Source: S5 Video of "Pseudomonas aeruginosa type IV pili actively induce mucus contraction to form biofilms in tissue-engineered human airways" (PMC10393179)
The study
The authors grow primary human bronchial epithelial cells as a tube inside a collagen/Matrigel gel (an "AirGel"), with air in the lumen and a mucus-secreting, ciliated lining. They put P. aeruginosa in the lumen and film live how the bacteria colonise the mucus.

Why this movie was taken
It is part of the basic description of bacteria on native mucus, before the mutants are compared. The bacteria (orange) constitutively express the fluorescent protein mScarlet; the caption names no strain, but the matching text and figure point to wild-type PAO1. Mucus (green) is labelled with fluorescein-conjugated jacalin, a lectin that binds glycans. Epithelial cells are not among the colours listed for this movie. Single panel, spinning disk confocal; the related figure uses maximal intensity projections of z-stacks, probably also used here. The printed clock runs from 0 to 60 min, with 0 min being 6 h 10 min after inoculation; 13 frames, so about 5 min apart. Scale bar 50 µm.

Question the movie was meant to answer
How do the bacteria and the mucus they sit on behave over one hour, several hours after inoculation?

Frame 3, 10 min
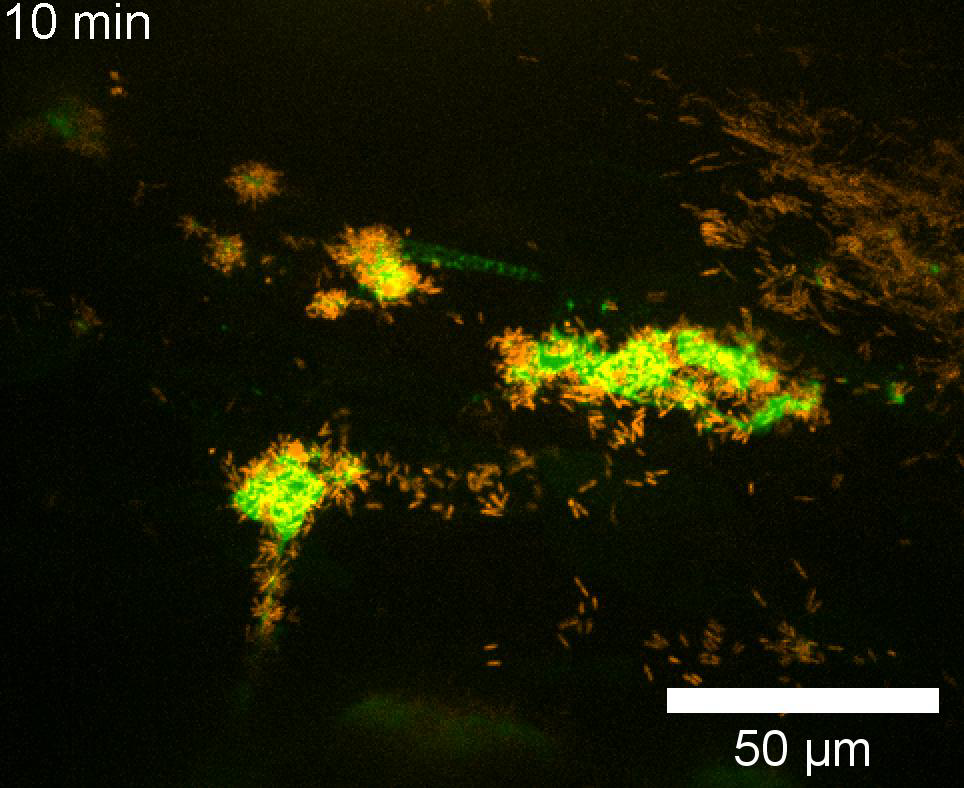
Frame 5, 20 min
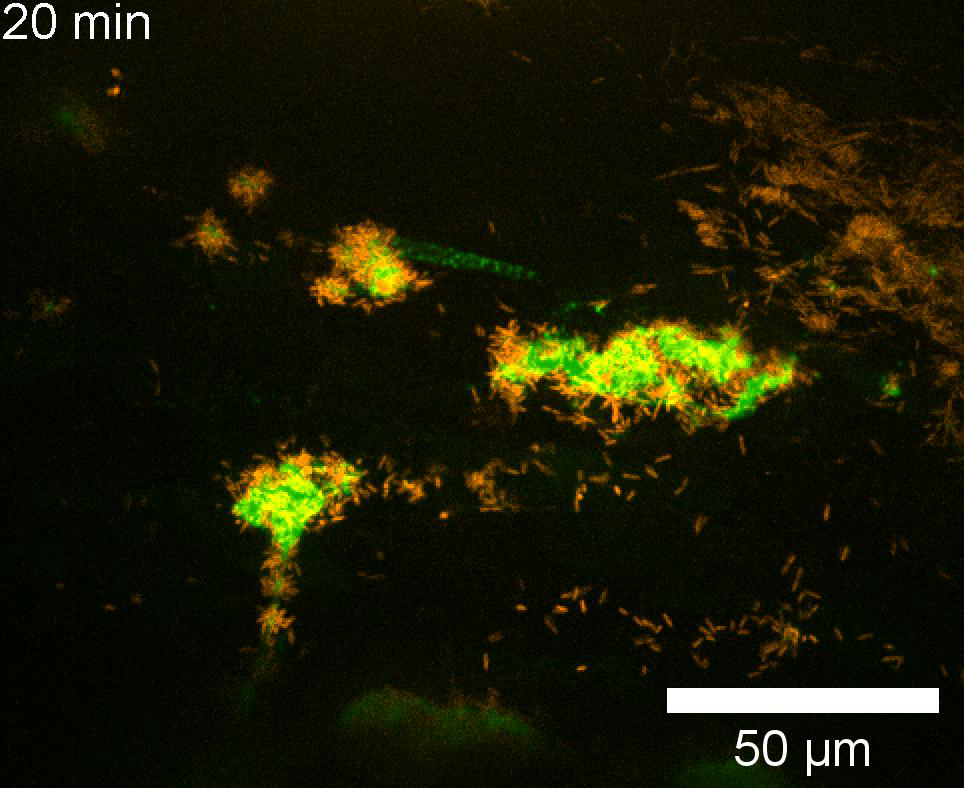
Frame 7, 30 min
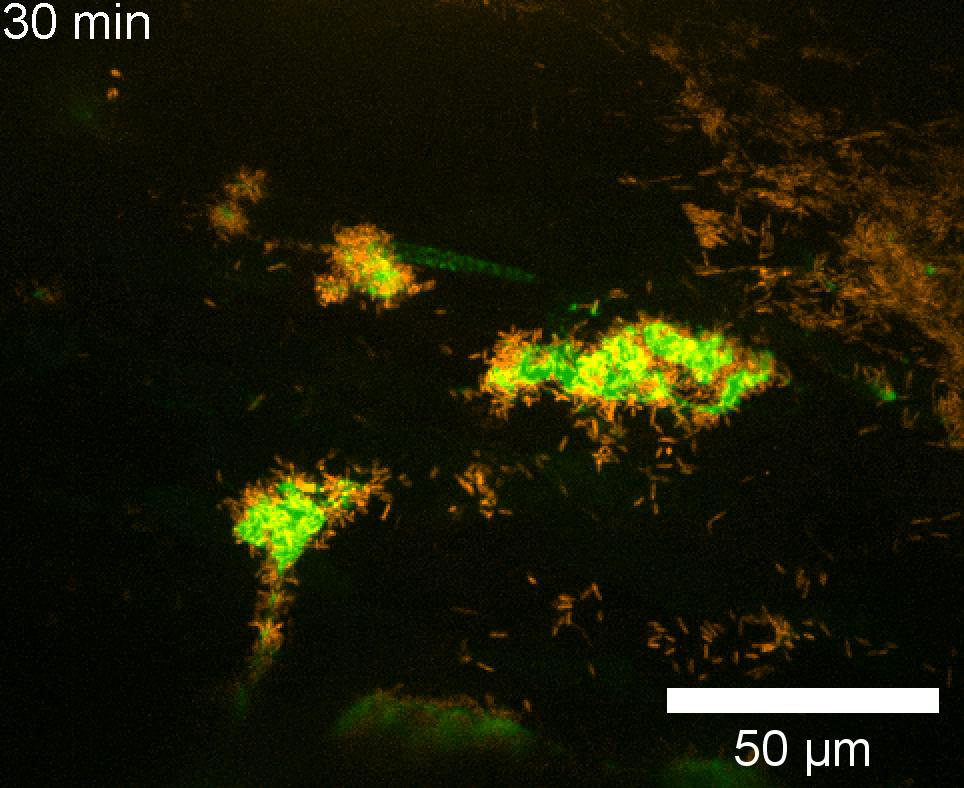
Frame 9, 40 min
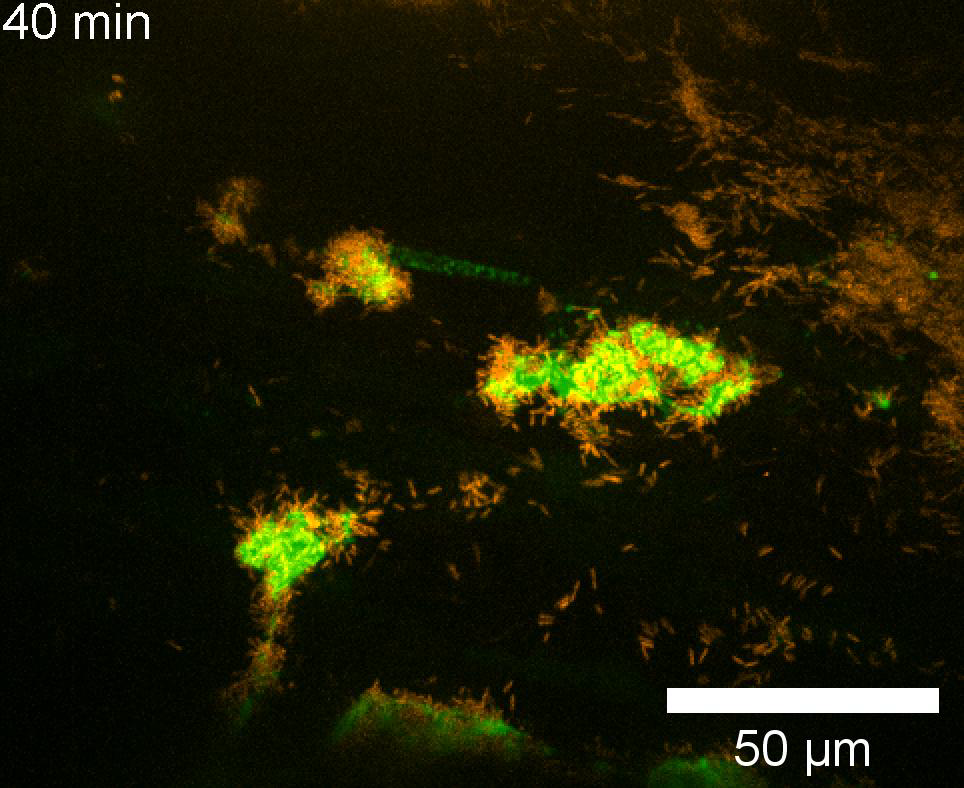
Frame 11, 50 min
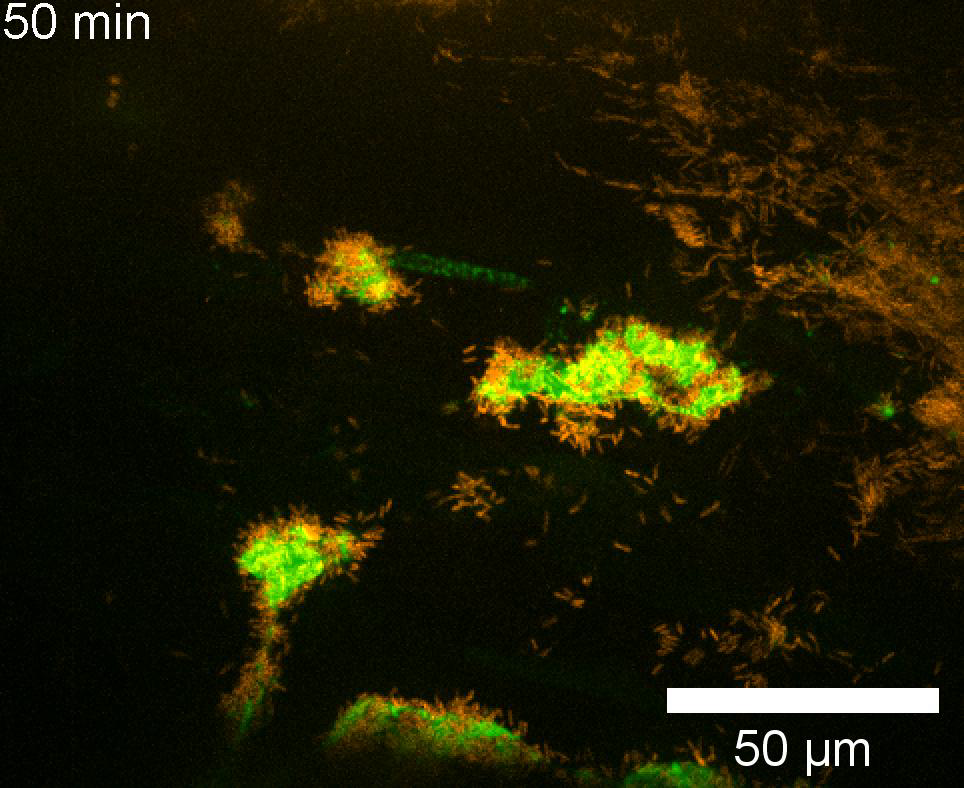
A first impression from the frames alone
Lower clump stays still for about 20 min, then starts moving as the rods bridging it to the large clump disperse, with its side arm lagging behind. Seen: the lower clump's mucus hardly moves until about 20 min, takes its first clear step by 25 min (about 3 µm), and keeps going. Over the same interval the file of rods toward the large clump thins out. As the body leaves, the tip of the side arm lags, so the arm swings to point back toward the large clump around 30-35 min and shortens afterwards. Inference: the clump may have been held in a tug-of-war between a tether on the side arm and a pull along the tail, then released when the tether failed. Aggregate motion would then depend on attachments breaking as well as on pulling. The notes describe the travel but not this delay. The reverse order is also possible: the moving clump may simply leave the rods behind.

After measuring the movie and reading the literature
Mucus clump creeps early; tether release not shown
In one movie, one bacteria-covered lump of airway mucus was not parked for 20 minutes: it began creeping between 5 and 10 minutes and then sped up unevenly, and nothing shows that a broken bridge of bacteria set it free.

What cannot be settled comes first: this is one clump in one movie, sampled every five minutes, with nothing cut and no mutant version, so the cause of its motion is untested.

The first reader saw a bacteria-coated mucus clump wait about 20 minutes, then leave as the rods linking it to a larger clump dispersed, its side arm trailing. The proposed cause was a failing tether.

The travel is real: about 16 µm in an hour, nearly straight along the tail. The wait is not. The clump has moved 0.6 µm by 10 min and 2.2 by 20. The tissue meanwhile shifts about 0.7 µm the other way and reverses at 25 min, hiding early motion and sharpening the apparent start. S8 Video holds the first half hour of this field with sharp cells. Against 3 of 3 cell patches the clump starts between 5 and 10 min and has gone about 3 µm by 20 min. It then speeds up unevenly, fastest at 30-35 min, and slows.

The order of rod loss is mixed. The strip beside the arm empties mainly at 25-35 min, well after onset. But it also dips from a 5 min peak just as motion starts, and the next cluster thins by 20 min before settling and staying. So motion precedes the main loss, not every loss. From 25 to 30 min the arm gains half the rod area the gap loses; afterwards most of the loss is not recovered in the arm. In S8 the nearest rods surround a mucus speck that drifts with the clump, looks elongated at 20-25 min, and is missing at 30 min, when the arm carries a nub. I infer capture; the transfer is not seen.

The arm lag is confirmed but modest: about 1.5 µm and 5-7°, strongest at 25-35 min and gone by 45 min. It fits a little drag or tension on that side. It does not show that anything held the clump still. No continuous labelled strand to the large clump is visible at high gain; an unlabelled one cannot be excluded.

The simplest account is a pull along the tail, with trailing rods partly collected and partly left. Pilus force is the paper's explanation for such motion in general and is inferred here. Weak drag easing at 25-35 min remains possible.

The paper shows this field, measures other aggregates in it and plots WT mucus area, but not this clump. Attachment-limited motion is known for mucus strands and modelled for piliated colonies. No independent repeat was established. Interest is low.

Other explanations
1. A tether on the arm holds the clump still and its failure releases it (about 10%). For: arm lag and swing at 25-35 min; the fastest step (30-35 min) falls when the near gap empties; some rod loss coincides with onset. Against: no standstill beyond 5-10 min; motion precedes the main rod loss; no continuous labelled strand to the large clump is visible at high gain in S8, though an unlabelled one cannot be excluded.

2. Weak arm-side drag that slows the clump and eases as the speck is captured or lets go (about 25%; can coexist with the best explanation). For: arm lag, elongated and co-drifting speck, later catch-up. Against: 5 min sampling cannot order events; passive surface drag would give the same swing.

3. Stage, focus or tissue drift. Excluded as the main cause: cells move 1 µm or less while the clump moves about 15 µm. Drift does produce part of the apparent delay and about 0.4-0.5 µm of the 25 and 35 min steps. Focus also changes (bottom mucus brightens from 21.7 to 48) and could alter rod areas.

4. Rods twitch away or are left behind. Likely for much of the loss, given the fall in arm plus gap area.

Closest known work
Nearest: PMC10393179 (opened; source). Same: mucus-borne aggregates move and fuse at about 0.5 µm/min (here up to about 0.67). Left as new: only this clump's uneven speed-up and a brief arm lag of about 1.5 µm, in one clump.

PMC8132470 (opened, passages): modelled pili tug-of-war limits motility of Neisseria colonies; same opposing attachments, no mucus strand.

PMC9060506 (opened, passages): pig mucus strands stretch, break or recoil and hold back transport; same attachment-limited motion, but centimetre scale and driven by cilia.

PMC10661087 and PMC5596833 (abstracts only): mucus threads anchor and reorient mucus bundles, without bacteria.

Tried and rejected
Mask centroid with a box that clipped the clump top in frames 1-5: replaced in a check. Tracking of the two bright spots, left mucus and lower-right rods lost or locked onto the wrong feature or the scale bar: not used. Far-right arm tip was noisy: replaced by arm centroid and templates. Lower-left background boxes were contaminated by the moving clump: not used. Lower-tail tracking had poor matches (0.51-0.91): not used. Automatic aggregate tracks in S6/S9 lacked a tissue reference: not used as repeats. My first claim that rods are unchanged until after onset was too strong and is narrowed to the main loss at 25-35 min; "smooth" acceleration is corrected to uneven. Searches for stick-slip or tug-of-war of aggregates on mucus found no closer case.

